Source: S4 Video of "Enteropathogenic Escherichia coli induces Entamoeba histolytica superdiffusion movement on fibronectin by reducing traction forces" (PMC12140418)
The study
The authors place trophozoites of the parasite Entamoeba histolytica (strain HM-1:IMSS) on arrays of flexible PDMS micropillars coated with human fibronectin, film them live, and test whether contact with bacteria alters their movement and the forces they apply to the substrate. Pillar bending is used as the readout of traction force.

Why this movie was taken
It is a cropped view, taken from S2 Video, of a trophozoite pre-incubated for 30 min with live enteropathogenic E. coli O55, then washed to remove most bacteria; its counterpart, S3 Video, shows a trophozoite without bacteria. Single panel, bright field, 20x objective, 37°C, no fluorescent marker. The regular round objects are the micropillars (2 µm diameter, 4 µm centre to centre, 5.3 µm high). According to the caption, curved shapes across the field are shadows of E. coli lying at different heights. One frame every 4 s; the printed clock is minutes:seconds, 00:00 to 03:56. No scale bar is visible in the frames supplied.

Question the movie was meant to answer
How does a trophozoite exposed to E. coli O55 move over the array, and how much, if at all, do the pillars it touches deflect?

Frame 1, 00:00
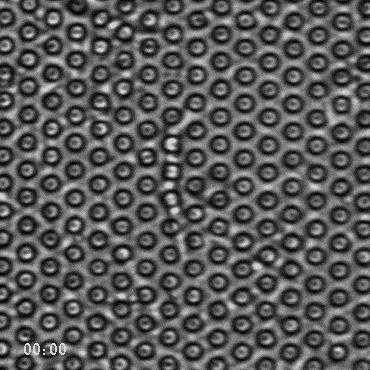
A trophozoite of *Entamoeba histolytica* crawls by cycles of actin polymerization, membrane blebbing and myosin II contraction, which push cytoplasm into new protrusions and pull up the rear. To turn contraction into traction it must grip its substrate; here the grip is offered by fibronectin on the pillar tops, which this parasite binds through surface proteins, including a proposed β1-integrin-like receptor (PMC4346268) whose existence is debated (PMC11302856). A pillar pulled sideways bends like a spring, so a shifted tip reports local force. The experiment asks whether half an hour with live enteropathogenic *E. coli*, which the amoeba can ingest (PMC2447883), alters its crawling and its grip.

At the start, the trophozoite has barely reached this part of the array: only a dark fragment of its border touches one edge, and the wider S2 Video places its body just outside. The column of bright refractile spots near the centre, with darkened pillars beside it, is therefore not the amoeba and is most likely a chain of *E. coli*. Pillars there keep the same hexagonal spacing as distant ones, so no cell is yet loading them. Bacterial shadows can evidently change a pillar's contrast without moving it.

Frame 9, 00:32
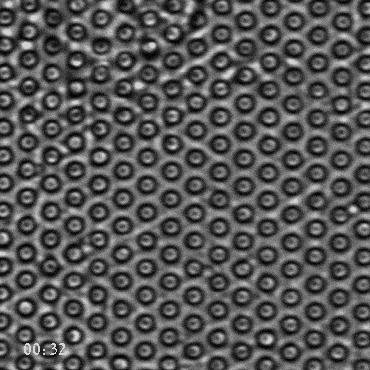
The trophozoite is entering from one edge of the array. A convex dark border, already at the edge in the first seconds, moves in by roughly 6 µm between 00:12 and 00:28, then holds about 8 µm, or two pillar rows, inside by 00:32. This curved front enclosing granular contrast moves as one unit, as a cell pushed forward by actin polymerization or blebbing would; the wider S2 Video shows that it is the leading edge of a rounded amoeba whose bulk is still outside.

The *E. coli* behave quite differently. The refractile column of 00:00 has left the centre within 4 s, and similar dark-and-bright chains appear elsewhere at 00:04 and 00:08, probably bacteria swimming or drifting through focus. Fainter rods and curved shadows ahead of the amoeba also change from frame to frame, so many bacteria remain after the wash, at various heights.

Pillars under the advancing border darken or brighten but stay on the lattice. The amoeba is over them without bending them visibly, through weak grip, low contraction or both.

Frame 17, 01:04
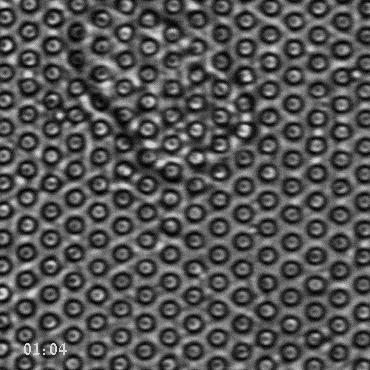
The trophozoite drives its way in with a sudden lobe. At 00:36 the border that had held for 8 s is still visible as an arc, but a fainter margin lies beyond it, and by 00:40 a distinct rounded lobe, set off by a notch, reaches roughly 8 to 9 µm farther in, so it formed at 1 µm/s or more. An old border outlasting a new margin resembles a bleb, in which membrane detaches and inflates ahead of the cortex, but neither membrane nor actin is labelled. The front then gains another 8 µm by 00:52, about 0.65 µm/s, as granular cytoplasm fills the lobe. Forward progress slows afterwards, while the leading region broadens sideways by about 7 µm toward 01:04, as if pressure had found a new outlet.

Pillars beneath the body, and those it newly covers, keep their lattice positions. Darkening along the border is probably refraction by the thick cell edge, so it should not be read as bending. The amoeba therefore advances without visible pillar deflection, perhaps through weak, short-lived adhesions or small forces shared among many pillars. Whether bacteria cause this requires the bacteria-free cell for comparison.

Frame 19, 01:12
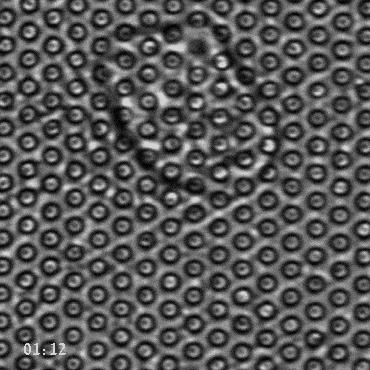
The trophozoite is now drawing its rear in behind it, so for the first time its whole outline lies within the array: an oblong body roughly 29 by 22 µm, judged from pillar spacing. Its trailing border and one flank withdraw, clearing the outer pillars on that side, while the opposite flank spreads about one pillar row by 01:08 and then holds. The original front gains little, so the cell is shifting obliquely, toward the side it favoured earlier. Myosin II contraction at the rear, pressing cytoplasm into the newer lobe, would probably produce this, though neither is visible.

Withdrawal also tests grip: pillars freed from a strongly adherent rear should recoil. Those uncovered here regain their normal contrast without an evident shift, arguing against strong residual pulling. One pillar near the rear turns wholly dark from 01:08 but stays on its lattice site, so thick cytoplasm or a vacuole above it is likelier than sideways bending.

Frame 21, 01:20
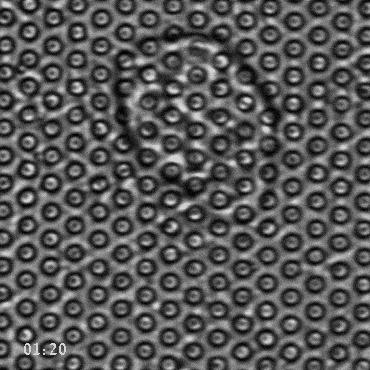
The trophozoite is still pulling in its rear and one flank as it leans toward the opposite flank. The trailing corner rounds in by about 3 to 4 µm, mostly by 01:16, and the old flank and rear border by roughly 2 µm, while the other flank bulges outward near the rear and then holds. The body keeps its size, roughly 30 by 22 µm, and the front begins to spread as a fainter, granular zone by 01:20, so retraction is redistributing volume rather than shrinking the cell. Cortical contraction probably drives it; bright patches between pillars rearrange every frame, consistent with moving granules and vacuoles.

The dark spot near the rear becomes a grey disc 3 to 4 µm wide at 01:16, then flattens as the rear border reaches it by 01:20. The disc stays centred on one pillar from 01:08 to 01:16 while the cell's border moves past, so it is probably that pillar seen through the overlying cell, perhaps with a vacuole on top, rather than an organelle carried along. Pillars just released from the flank stay on the lattice, with no visible recoil.

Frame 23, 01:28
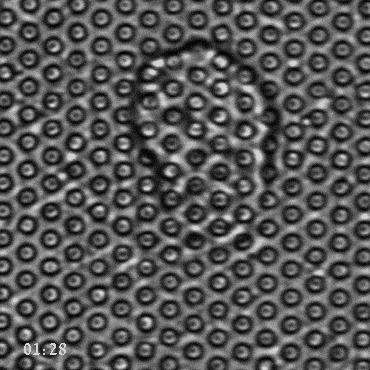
The trophozoite is converting its sideways spread into renewed forward extension. The old flank and the rear corner beside it draw in by roughly 2 to 3 µm over 8 s, trimming the rear half to about 20 µm wide, while the opposite flank holds and its sharp border lengthens toward the front. Granular contrast reaches about 3 µm further ahead by 01:28 and lies inside a faint curved margin continuous with both flanks. This is probably a thin leading lobe fed by cytoplasm squeezed from the contracting side, although its border is weak and *E. coli* shadows cross it.

The contracting rear corner and flank now form a smoother, stronger border, consistent with cortical tension or local thickening. As that border passes over the pillar that carried the grey disc, only a pale patch remains beside it, and the pillar itself cannot be judged.

Another row of pillars released from the old flank sits on the lattice without visible recoil. Cores under the body look lopsided, but their outer rims stay in register, so refraction by cytoplasm explains them better than bending.

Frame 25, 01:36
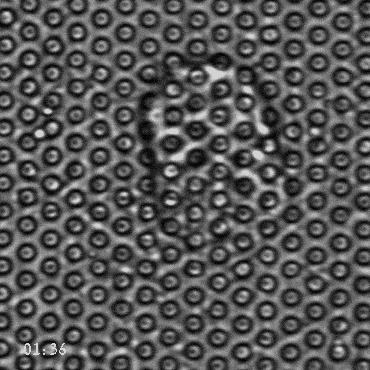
The trophozoite is now pulling its rear up behind the advancing cytoplasm. The rear corner on the old flank folds in first, by 01:32. The rest of the rear border follows by 01:36, for a retraction of about 2 µm in 8 s. The opposite flank, toward the front, spreads by 2 to 3 µm, while the foremost granular zone gains little and its edge stays indistinct. Myosin II contraction at the rear, squeezing cytoplasm forward and sideways, would probably produce this sequence.

Within the body, a pale oblique band several µm long opens between pillars at 01:32 and breaks into shorter patches by 01:36, consistent with flowing cytoplasm or deforming vacuoles. The dark bridge beside it, which briefly joins two pillars, vanishes just as fast, so refraction is likelier than bending.

The pillar that had carried the grey disc has emerged upright on its lattice site, with an ordinary core. Its strange look therefore came from the cell above it, and retraction leaves no visible bend even there, though brief deflections while it was covered cannot be excluded.

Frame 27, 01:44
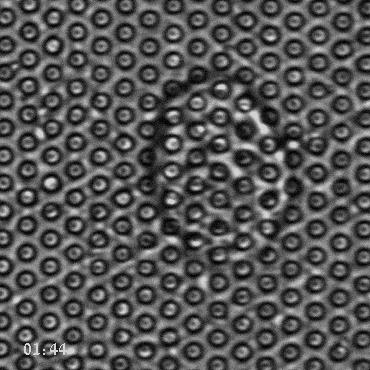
The trophozoite is shifting its bulk into the lobe it built earlier, and the rear follows in sequence. The corner on the old flank rounds in first, by 01:40, while the rearmost edge holds; by 01:44 that edge has also drawn in by roughly 2 to 3 µm. The opposite flank, toward the front, pushes out by a similar distance. The front, indistinct until now, gains a stronger dark border without clearly advancing, as if cytoplasm were thickening a thin lobe. Rear contraction probably drives this filling, although a change in cell height could also sharpen the edge.

The pillars freed at the rear and old flank stand on their lattice sites, with no evident recoil. One pillar inside the advancing flank turns dark and looks swollen by 01:44, but its centre stays in register, so overlying cytoplasm or a vacuole is likelier than bending. The cell thus keeps relocating without visible traction, though small deflections could be missed.

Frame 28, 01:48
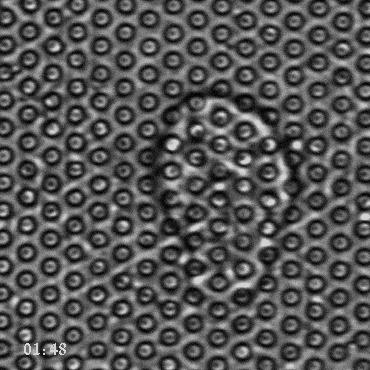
The trophozoite is turning rear contraction into a fast forward surge. In 4 s the rear border draws in by a little over 2 µm, about 0.6 µm/s and roughly twice its average pace since 01:28, and becomes a smooth, tight arch that continues onto the newer flank, which holds. At the front, a lobe narrower than the body extends roughly 5 to 6 µm among pillars that were clear at 01:44. Because it joins the cell body through a neck and has its own dark border, it is probably cytoplasm rather than *E. coli*.

The simultaneous pull and push suggest that myosin II contraction pressurizes the cytoplasm and drives it into a weak part of the front. In *E. histolytica* on uncoated glass, pressure gradients of this kind fill blebs and pseudopods (PMC11302856), but one frame interval cannot separate a bleb from actin-driven extension.

The pillars released at the rear regain normal contrast at their lattice sites. The dark, swollen-looking one from 01:44 now looks ordinary in the same place, supporting overlying cytoplasm rather than bending. Even this rapid shift produces no visible deflection.

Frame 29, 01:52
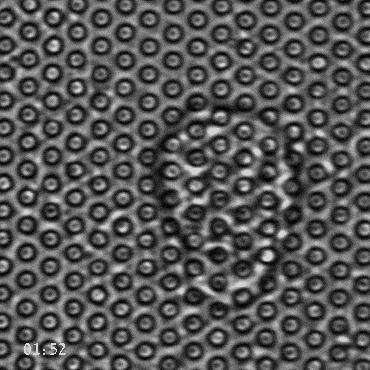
The trophozoite follows its surge with a pause at the front while the rear keeps closing up. The rear border draws in by about another 2 µm, but the forward lobe roughly holds its reach, with its dark edge lying among the same pillars as at 01:48. The smooth, tight arch at the rear has broken into an irregular border, and the newer flank zigzags between pillars. Pressure may have eased once cytoplasm entered the lobe, leaving a slacker cortex, though a change in cell height could alter the edge the same way.

Contrast meanwhile rearranges most in the front half, where curved bright bands now wrap around pillars near the base of the lobe. Cytoplasm and vacuoles flowing into the new space would probably produce this; ingested bacteria cannot be identified here.

Pillars beside these bands look lopsided or darkened but stay near their lattice sites, and those exposed behind the rear show no evident recoil. Neither the surge nor this refilling phase visibly loads the pillars.

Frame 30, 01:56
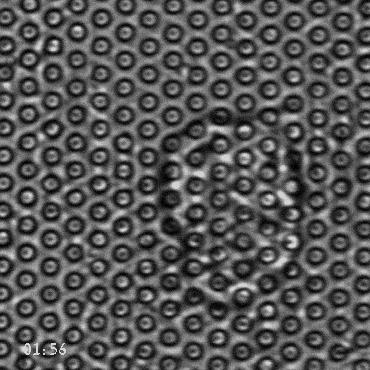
The trophozoite is redistributing cytoplasm sideways while its front still waits: the rear border draws in by about 2 µm, again a smooth line that slants across the corner on the old flank, yet the forward lobe keeps roughly its reach. The newer flank takes up the displaced volume, spreading about 2 to 3 µm toward the front and replacing its zigzag edge with a fuller border. Renewed cortical tension at the rear, with a more yielding side, would probably explain this, so any slackening suggested at 01:52 was brief.

Two short, bright, parallel rods, each about 3 µm long, appear between pillars beneath the cell. They are the right size for *E. coli*, but vacuoles or cytoplasm squeezed along the gaps could look the same, so ingestion cannot be claimed.

Several pillars along both flanks lose their bright cores, and a dark bridge joins two near the rear, but their centres stay in register. The newly freed rear pillars show no evident recoil.

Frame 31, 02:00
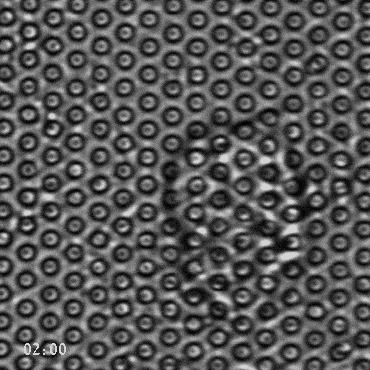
The trophozoite is again tightening from behind and leaning into its newer flank, while the forward lobe gains little. The rear border draws in by about 2 µm, and the rear corner on the old flank folds in with it. On the newer flank, a thick dark border shifts outward by perhaps 1 to 2 µm behind its midpoint. Rear contraction shifting cytoplasm sideways remains the likeliest cause.

The two bright rods are gone after 4 s, and broader, angular patches fill many gaps between pillars, with the strongest beside a dark wedge on the newer flank. This weakens the *E. coli* reading and favours cytoplasm or vacuoles deforming between pillars, although bacteria could have moved or left focus.

The dark bridge near the rear has also vanished, as refraction would. Pillars next to the bright patches stay in register, and those released behind the cell show no evident recoil. A pillar well away from the amoeba now has an equally distorted core, probably from a passing bacterium, so altered contrast alone cannot signify traction.

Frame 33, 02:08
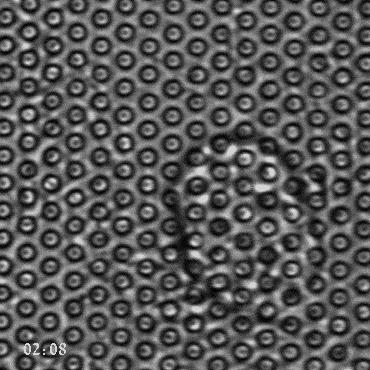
The trophozoite is rounding up its rear and spreading further into its newer flank, while the front holds among the same pillars. The rear border draws in by about 2 µm over 8 s. It tightens into a dark bar by 02:04, then becomes a smooth arch by 02:08 as its corner toward the newer flank folds in. The old flank sharpens into a continuous dark line but barely moves. On the newer flank, disturbed contrast reaches about 2 to 3 µm further out, mostly by 02:08. Tension along the rear and old flank would probably divert cytoplasm into this more yielding side.

Bright patches line the newer flank at 02:04, then fade there and regroup nearer the rear, leaving the middle more even. Moving vacuoles or cytoplasm could do this; ingested *E. coli* cannot be recognised.

Several covered pillars have dark cores, but their centres stay in register, and those uncovered at the rear show no evident recoil. Tightening still produces no visible traction.

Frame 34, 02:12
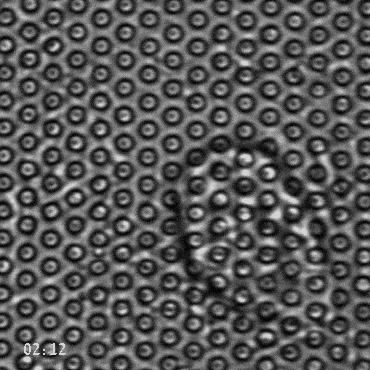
The trophozoite is churning its cytoplasm while its rear tightens only slightly and the front makes no clear gain. The rear arch draws in by about 1 µm, slower than before, and clears the pillar at its corner toward the newer flank. The old flank holds as a dark line, but its corner with the front tidies up, and a pillar distorted there at 02:08 looks nearly normal. On the newer flank a fuller curved border lies perhaps 1 to 2 µm further out, so displaced cytoplasm probably still goes that way.

The middle, fairly even at 02:08, now has bright patches in most gaps, including a wedge beside the old flank. Cytoplasm or vacuoles pressed between pillars would explain such fast change, but *E. coli* cannot be excluded.

Cores switch between dark and bright, and one pillar by the wedge looks stretched, yet centres stay in register. The freed pillars show no evident recoil, so visible traction is still lacking.

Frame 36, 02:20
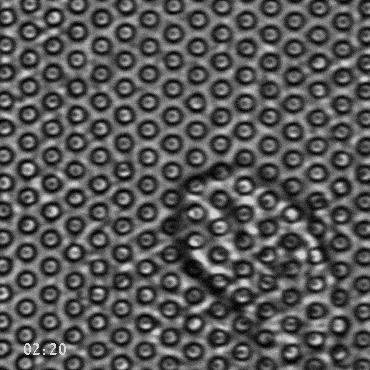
The trophozoite has resumed stronger retraction and is stretching out ahead at the same time. The rear border draws in by roughly 3 µm over 8 s, losing its arch by 02:16 and becoming a dark line slanting across the old-flank corner by 02:20. Toward the newer flank, the front sends out a narrow, pointed extension by 02:16, which broadens into a granular lobe by 02:20, roughly 6 to 7 µm beyond its position at 02:12 and close to the edge of the view. The same lobe is clear in the wider S2 Video, so this is cell rather than a band of *E. coli*. The body lengthens to at least 30 µm: it is elongating, not compacting. Myosin II contraction at the rear, pushing cytoplasm into the new lobe, would explain the pairing.

The old flank thickens into a dark bar with a bright strip inside it by 02:20, probably a steep cell edge or cytoplasm packing against a tense cortex.

Several pillars released at the rear regain normal contrast on their lattice sites. The one darkened in the bar and the swollen-looking one inside the newer flank also stay centred, so even renewed contraction leaves no visible bend.

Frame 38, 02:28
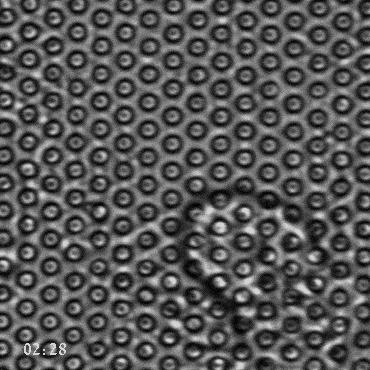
The trophozoite is pulling its rear in and feeding that volume into a new front lobe. The rear border draws in by about one pillar row, roughly 3 to 4 µm over 8 s, and by 02:28 its slant has become a rounded arch. The lobe sent out earlier swells into a rounded bulge on the newer-flank side by 02:28, with its leading margin now at the edge of the view. A dark arc crosses the cell at the lobe's base, marking where the body's border had been, and the lobe beyond it looks paler and smoother than the granular body. That resembles a bleb or a clear pseudopod not yet filled with endoplasm, though the cortex is unlabelled. On the old flank, the dark bar keeps its place but extends one to two pillars further toward the front, darkening a pillar there from 02:24.

Bright bands curve around central pillars at 02:24 and break up by 02:28, again consistent with cytoplasm or vacuoles flowing between pillars.

The pillars freed at the rear look normal, with no evident recoil. The one in the dark bar stays centred, and the swollen-looking one is ordinary again, so this sustained retraction still leaves no visible bend.

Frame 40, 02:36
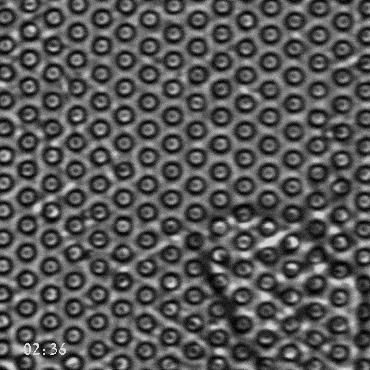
The trophozoite is pulling away from its rear and old flank together and filling the lobe it has just made. The rear border draws in by about 3 µm over 8 s. The old flank's sharp L-shaped inner strip at 02:32 is gone by 02:36, when that border lies about 3 µm further in. The dark bar keeps its end nearer the front. On the newer flank the lobe's margin barely moves, but the dark arc at its base has faded by 02:32, and by 02:36 strong granular contrast occupies the lobe right up to that margin. Contraction along the two trailing sides probably drives endoplasm into the space already bounded by the lobe, so outline and cytoplasm advance in two steps.

The body also brightens into patches between pillars, including an oblique streak about 6 µm long, probably deforming vacuoles or flowing cytoplasm; ingested bacteria cannot be identified.

A pillar near the old flank looks dark and swollen at 02:32 but lopsided and in place by 02:36. Freed pillars show no evident recoil, including one whose core remains dark. This broader reshaping still produces no visible bend.

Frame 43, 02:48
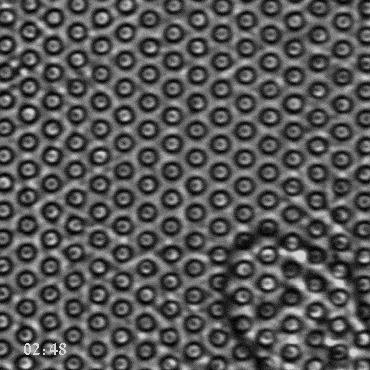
The trophozoite is gathering its rear and old flank into one rounded arch and moving out of view, with its front now at or beyond the edge of the crop. The rear border draws in by about 3 to 4 µm over 12 s: it changes little by 02:40, retracts mostly by 02:44, then largely holds. The old flank's rear corner folds in by about one pillar column, while its forward part moves little. Cortical contraction along both trailing sides would probably push cytoplasm forward and toward the newer flank. That flank's straight border gives way to oblique bands by 02:48, perhaps a new lobe, although *E. coli* could produce the thin curves outside the cell.

A bright space under the rear arch shifts toward the newer flank by 02:48, consistent with a moving vacuole or cytoplasm. One covered pillar turns almost black at 02:44 but has a bright, centred core 4 s later, so refraction is likelier than bending. Pillars freed by the contraction stand on their lattice sites without evident recoil.

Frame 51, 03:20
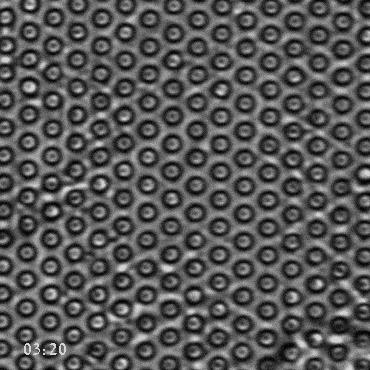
The trophozoite is crawling out of view, and its trailing end now behaves as one retracting unit. The rear arch withdraws by about 13 to 14 µm in 32 s, averaging 0.4 µm/s, with a near-pause at 03:04 before it continues to 03:20. Pulsed myosin II contraction could produce this rhythm, but the wider S2 Video offers another cause: at about 03:00 to 03:04 the hidden front meets a smaller trophozoite, then spreads along its side. The newer flank closes into a curved border by 02:52, so the lobe suggested there at 02:48 did not keep spreading sideways.

From about 03:00 a small bright spot on a thin stalk follows 3 to 5 µm behind the rear, travelling more than 10 µm with it. It is probably a bacterium or a retraction thread stuck to the tail, unlike the free *E. coli*.

This gives the best grip test so far, because about twenty pillars beneath the cell at 02:48 are bare by 03:20. Their centres match in both states to within about 0.2 µm, and none visibly recoils. Traction was therefore small, or spread below what this view resolves. Attributing that to *E. coli* still needs the bacteria-free trophozoite.

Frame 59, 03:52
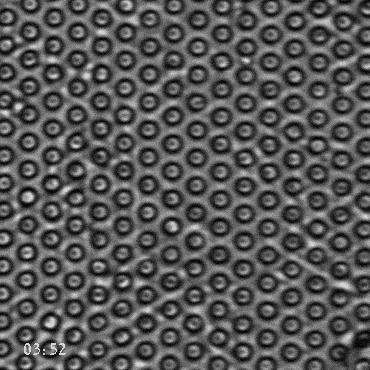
The trophozoite leaves by swinging round rather than simply drawing in its tail. Between 03:20 and 03:32 the old-flank end of its trailing border sweeps about 7 to 8 µm toward the exit, roughly 0.6 µm/s, while the newer-flank end stops at one pillar from about 03:28. The border then gains only another 3 to 4 µm by 03:40 and hardly moves afterwards, leaving a sliver in the corner of the array. The wider S2 Video shows why: the body lies pressed against a smaller trophozoite, has turned about it, and extends a new lobe alongside the view from about 03:36. The stalled margin therefore marks a change of course, probably imposed by contact, rather than loss of motility.

The five or six pillars it uncovers return to ordinary contrast on the same centres, without evident recoil; the one still under its dark margin cannot be judged.

Across the vacated array, bright spots flicker as before, yet oblique threads about 10 µm long recur in nearly the same places from 03:32 onward. These are probably *E. coli* chains or shadows lingering at one height, rather than free swimmers, and the pillars beside them also keep their spacing.

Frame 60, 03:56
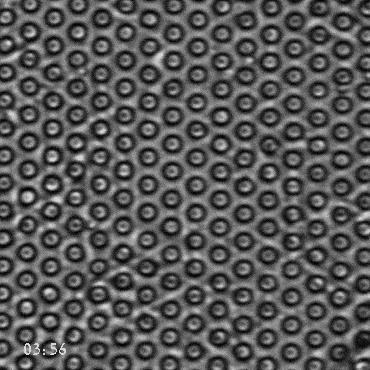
The trophozoite makes no clear further progress within this view: its dark margin still covers the same pillar in the corner of the array. It has not stopped, however. In the wider S2 Video its body, still touching the smaller trophozoite, is reshaping and extending away from this array, so the fixed margin is its side rather than a stalled tail.

The *E. coli* left behind keep moving or changing height. One oblique thread persists but weakens, another on the side nearer the departing amoeba largely fades, and a curved one appears between nearby pillars. Some threads are thus less settled than I suggested at 03:52. Pillars beside them look pinched or darkened yet stay on their lattice sites, so bacterial shadows can imitate bending.

The amoeba crossed the array by repeated lobe formation and rear retraction, leaving no visible pillar deflection during or after its passage; no pillar held an offset above about 0.3 µm. This fits weak or widely shared traction, below what this view resolves. It does not show zero force, and blaming *E. coli* requires the bacteria-free trophozoite.

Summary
*Entamoeba histolytica* is thought to crawl by polymerizing actin, blebbing and contracting myosin II, which pushes cytoplasm forward and pulls up the rear; traction also requires grip, here offered by fibronectin. The trophozoite's border touched the array from the start, lay about 8 µm inside by 00:28, then threw out a lobe of 8–9 µm by 00:40 and advanced at about 0.65 µm/s to 00:52. From 01:12 it kept one oblique course at about 0.35 µm/s, an oblong body of roughly 29 by 22 µm that reshaped repeatedly: a lobe surged 5–6 µm at 01:48 and another formed from 02:16 to 02:28, then filled. The rear withdrew roughly 21 µm from 01:28 to 02:28, and at about 0.4 µm/s, in steps, from 02:48 to 03:20. From 03:40 only a still margin remained in view, because the amoeba had met a smaller trophozoite just outside and turned (wider S2 Video). Pulsed contraction would explain the steps, but no molecule was visible. Covered pillars changed contrast yet stayed on their lattice sites, and released ones showed no evident recoil.

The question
The movie largely answers it. This *E. coli* O55-exposed trophozoite remains motile and directional, and no pillar it touches visibly deflects. Offsets held for about 20 s beneath it have a median of 0.07 µm, 95% lie below 0.16 µm and none exceeds about 0.3 µm, much of which is optical distortion by the cell. About twenty pillars uncovered from 02:48 to 03:20 show no recoil. In the bacteria-free S3 cell the same measure gives a median of 0.15 µm, with a third of readings above 0.2 µm and a maximum near 0.5 µm, and that cell shifts only about 8 µm net in four minutes while extending and retracting projections. The contrast fits weaker pulling and more persistent movement after bacterial exposure, but it is one cell each, the same distortion affects both, and zero force is not shown.

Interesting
1. The amoeba moves fast without visible pulling or rear recoil, while the near-stationary bacteria-free cell bends pillars. Weak, short-lived adhesion or friction shared among pillars may free the exposed cell; fibronectin otherwise strengthens adhesion and slows this amoeba on glass (PMC11302856). Absence of large bends is fairly sure; the mechanism is a guess. Many cells, softer pillars and imaging of cell–pillar contacts would test it.

2. Front and rear are loosely coupled, and lobes form in two steps. At 00:36 and 02:28 the old border survives as an arc while a new margin lies ahead, and granular cytoplasm then fills the space; from 01:52 to 02:08 the rear advances while the front waits. Pressure-driven blebs are the likeliest cause, with moderate confidence. Labelled membrane, actin and myosin II, faster imaging and myosin inhibition would test this.

3. The near-pause at 03:04 and the final turn coincide with contact with a second trophozoite, so that slowing should not be read as a bacterial effect. The contact is clear in S2; that it caused the turn is a moderate inference from one encounter. Comparing many encounters with and without bacteria would test it.

